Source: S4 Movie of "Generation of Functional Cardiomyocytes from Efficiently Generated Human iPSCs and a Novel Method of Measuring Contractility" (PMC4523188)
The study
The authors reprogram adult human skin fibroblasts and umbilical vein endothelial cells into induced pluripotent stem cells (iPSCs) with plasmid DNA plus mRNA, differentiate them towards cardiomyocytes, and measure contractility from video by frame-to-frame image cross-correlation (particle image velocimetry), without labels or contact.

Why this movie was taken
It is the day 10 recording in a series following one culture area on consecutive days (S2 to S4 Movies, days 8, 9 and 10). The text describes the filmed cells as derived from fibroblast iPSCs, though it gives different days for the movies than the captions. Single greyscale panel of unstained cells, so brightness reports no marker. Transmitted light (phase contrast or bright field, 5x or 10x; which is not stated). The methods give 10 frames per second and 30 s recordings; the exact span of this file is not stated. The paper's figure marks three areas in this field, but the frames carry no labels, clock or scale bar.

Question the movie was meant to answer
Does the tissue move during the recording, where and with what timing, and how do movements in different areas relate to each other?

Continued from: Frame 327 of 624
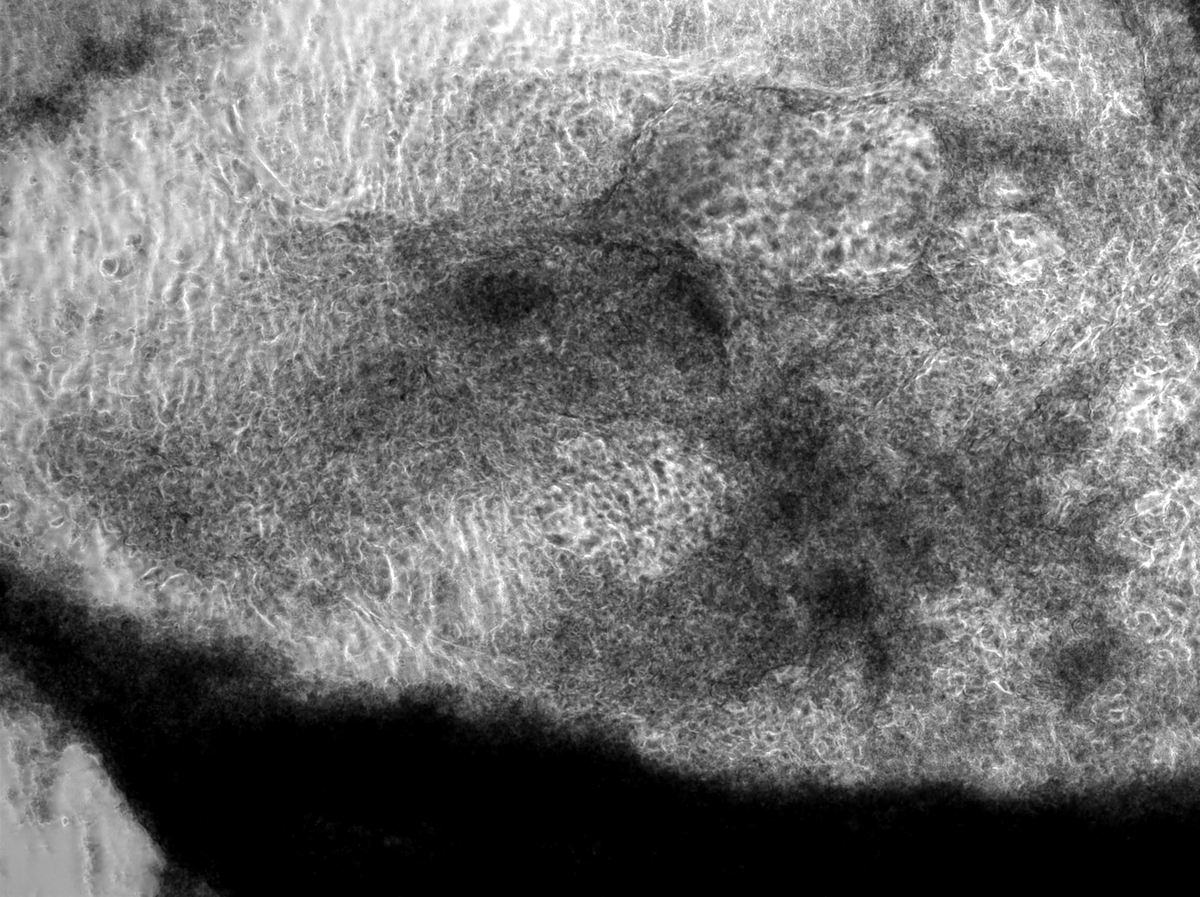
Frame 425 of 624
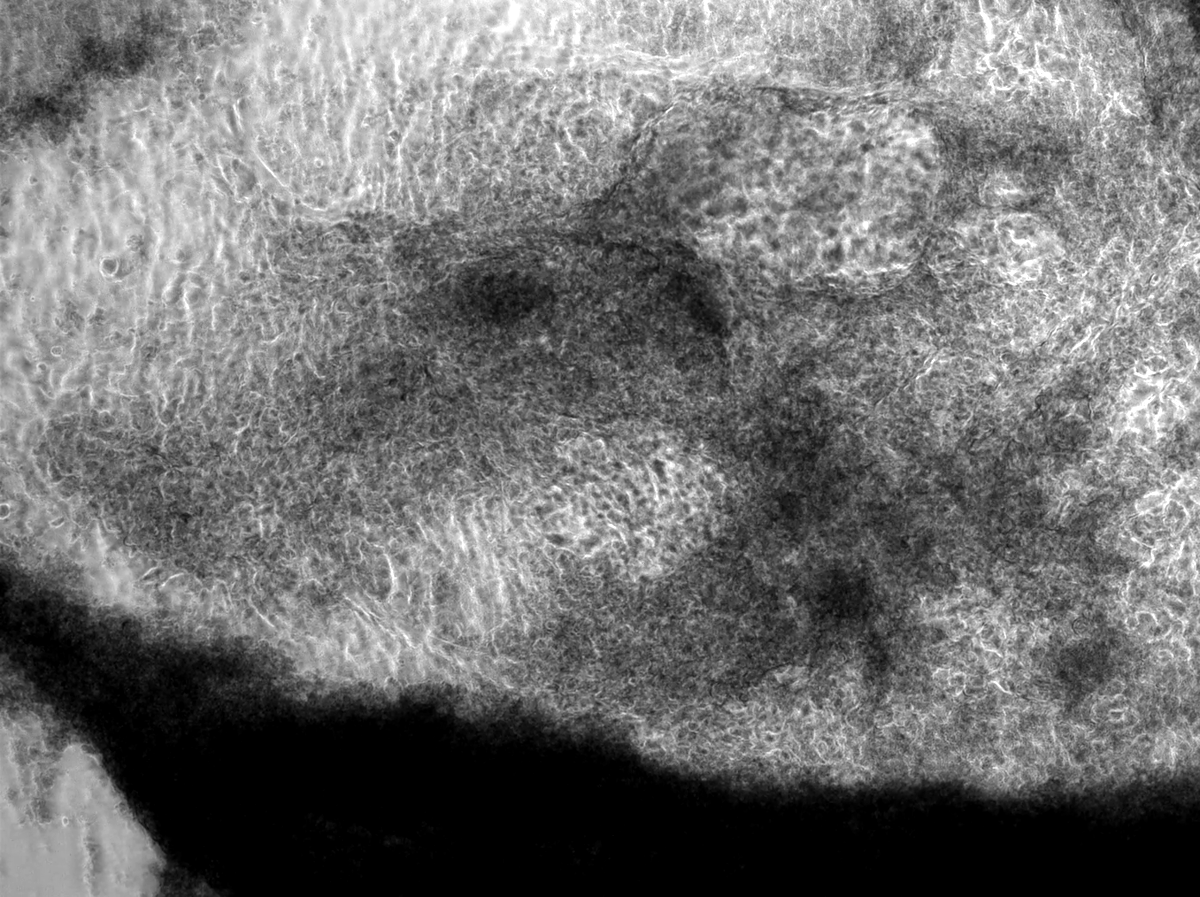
The tissue still beats and recovers fully, and seven more beats have brought the lead back to the lower island. In the first two, near frames 331 and 345, the margin patch and the dark region between the islands still moved unusually early, ahead of the lower-island sheet or level with it. From the beat near frame 359 the lower-island area clearly pulled first again. The two intervals around this change are the longest so far, about 15 frames. This pattern would fit a margin pacemaker that took over for about three beats and then slowed, letting the lower island recapture the rhythm, although drift in conduction could look alike.

In the latest beat the sheet beside the lower island goes from rest to a strong pull within two frames: its dark spot moves toward the island and its trailing extension shortens. Two frames later the spot is back at its rest position and at its densest, while the margin patch and the region between the islands are at their peak. After two more it is well past rest on the far side, where the band is still dark.

Passive recoil would not carry it so far, so cells on that side probably contract slightly later and pull back. Sequential activation through gap junctions would explain this, but stretch-triggered contraction could too. Recoil is nearly complete two frames after that.

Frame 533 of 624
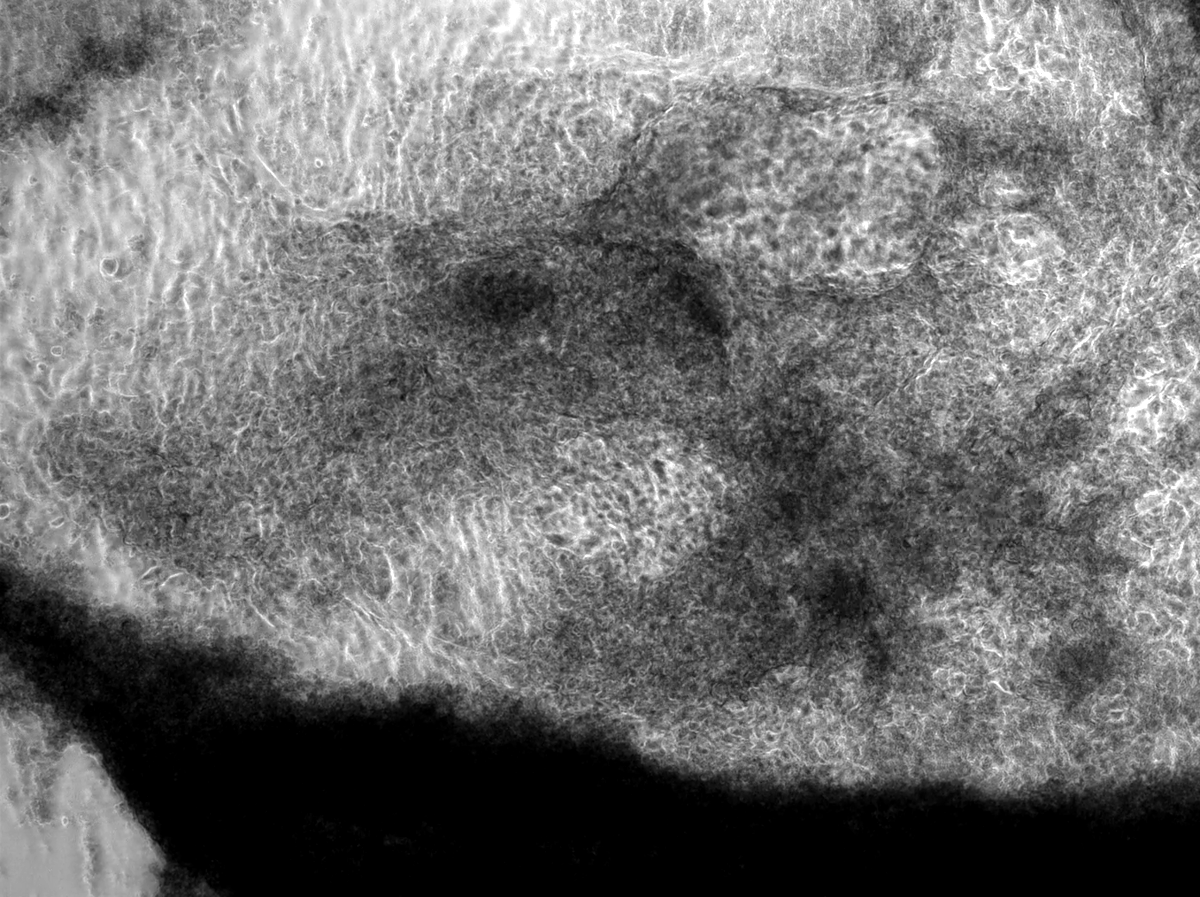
The tissue is still beating and still relaxes. After eight more beats, averaging 14 frames apart, the islands, dense spots and ridge closely match their form at frame 425, so the cells show no visible contracture or detachment, and their calcium clearance and matrix recoil are probably keeping pace with the rhythm. Beats are slightly farther apart than the 13 frames of the opening stretch, a small slowing that could reflect pacemaker cells drifting in rate or cooling of the dish.

In the latest beat the cells stay quiet for at least five frames, then within two frames the spot beside the lower island has shifted toward the island, and the margin patch and the dark region between the islands are also well on their way. Two frames later the spot is back in place and dense; after two more it lies on the far side of its rest position, almost as far out as it had been pulled in, and then it settles. Slower relaxation of the first group could delay its return but could not carry it past rest, so later shortening beyond it is the better explanation. The lag between lower island and margin is small in this beat, whereas around frame 471 the lower island was clearly ahead. A variable lag favours coupled areas with weak links, but gap-junction conduction and stretch triggering remain unseparated.

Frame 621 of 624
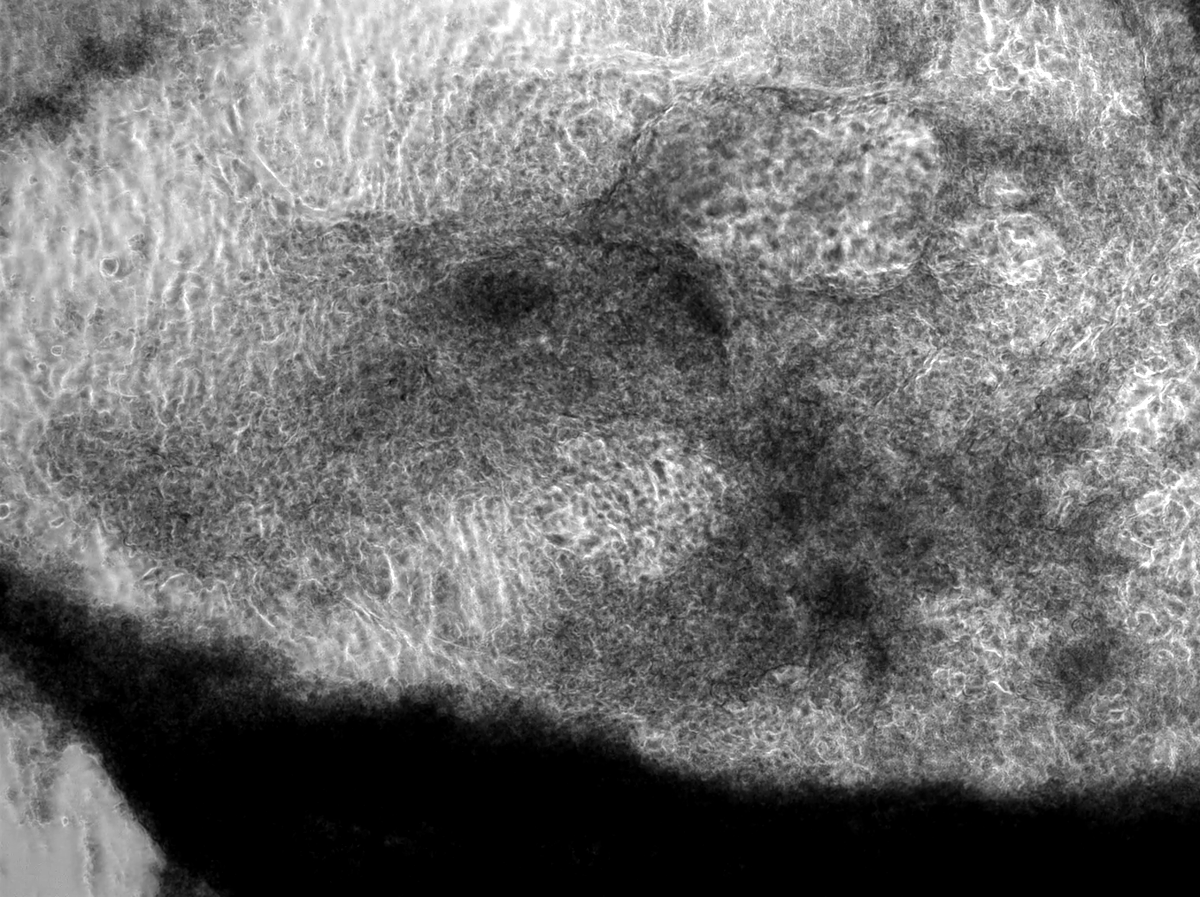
The tissue is still beating at the end, but over the last several beats the balance beside the lower island has shifted. Its spot used to be pulled toward the island and then swing almost as far the other way; the swing past rest has shrunk to about a third of its earlier size, and the first pull is held longer. In the latest beat the cells go from rest to a strong pull within two frames, and two frames later the spot is still more than halfway in and the sheet between island and ridge still fully drawn, a moment when earlier beats had already reversed. The spot returns only after two more frames. The margin patch and the region between the islands beat as before, a little after the lower island.

The lower-island group therefore now seems to win more of the contest with the cells on its far side, which probably contract later, more weakly or against a longer contraction. The resting position agrees: the spot and the band beyond it no longer return quite to their old places but stay slightly nearer the island, a drift that has built up gradually, while the rest of the sheet has not moved. This may be a trace of incomplete relaxation, or slow yielding of matrix. One rhythm still spans all areas. Without voltage or calcium signals, stretch triggering remains possible, and non-muscle cells may simply be dragged.

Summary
The culture behaves as a beating tissue: cells that are probably cardiomyocytes shorten, drag attached neighbours and matrix, then recoil. The recording opens at the end of one relaxation, and a new beat starts at frame 7 in the sheet beside the lower island. By frame 9 the bubble-bearing margin and the dark region between the islands have joined, and by frame 15 they are back at rest. In cardiomyocytes generally, rapid calcium release starts shortening, and slower calcium clearance with elastic recoil ends it.

There are 45 beats, averaging 13.7 frames apart, with intervals from about 12 to 15. The interval lengthens slightly, from about 13 frames early to 14 late. At 10 frames per second the mean is about 1.4 s (44 beats per minute); if the file covers 30 s, it is about 0.7 s. Most of the tissue returns to the same resting form throughout, but beside the lower island the rest position creeps slightly toward the island, most clearly in the last beats.

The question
The tissue clearly moves, in three main areas: the sheet beside and below the lower island, the patch at the bubble margin, and the dark region between the islands. Each beats once in every one of the 45 cycles. The islands move about a third as far, and the ridge less.

The areas share one rhythm with a short, variable lag. Usually the lower island leads, the margin follows by about one frame at half-rise, and the region between the islands moves just after the margin. In 15 beats the frames catch the lower island moving while the margin is almost still; in one, at frame 315, they catch the reverse, and in the next two the margin is still early. The margin and the region between the islands keep a steadier timing to each other than to the lower island. This fits coupled areas joined by a weak link, with more than one possible pacemaker. Movement cannot separate electrical conduction from stretch triggering, or cardiomyocytes from dragged cells.

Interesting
1. The dark spot beside the lower island is pulled toward the island, then swings past rest to the other side, in nearly every beat. Recoil alone should not overshoot in damped tissue, so two neighbouring groups probably shorten in turn and pull against each other. Over the last several beats the return swing shrinks from nearly the size of the first pull to about a quarter to a third of it, while the first pull is held longer. I am fairly confident of the movement, less of the cause. Calcium imaging with displacement maps would show whether the second group is activated later or is weakening.

2. The leading area switches to the margin for about three beats near frames 315 to 345, after an early margin beat, and two long intervals of about 15 frames accompany the return. Competition between two pacemakers would explain this. In mouse cardiomyocyte cultures the site of origin also switches often, and blebbistatin reduced the spatial complexity of the activity without changing the mean rate [PMC9541716], so force may influence which site leads. Confidence is good for the first reversed beat, moderate for the next two. A multielectrode array, with and without blebbistatin, would test it.

3. The coarse-textured islands deform little beside beating tissue. They may be non-muscle colonies, cysts or stiff, anchored areas. Their identity is a guess. If non-muscle cells also lie between the beating areas they could be the weak link: in a cell-by-cell network, adding fibroblasts between cardiomyocytes slowed propagation [PMC3123623]. Troponin T and lineage-marker staining after filming, with stiffness mapping, would distinguish these.

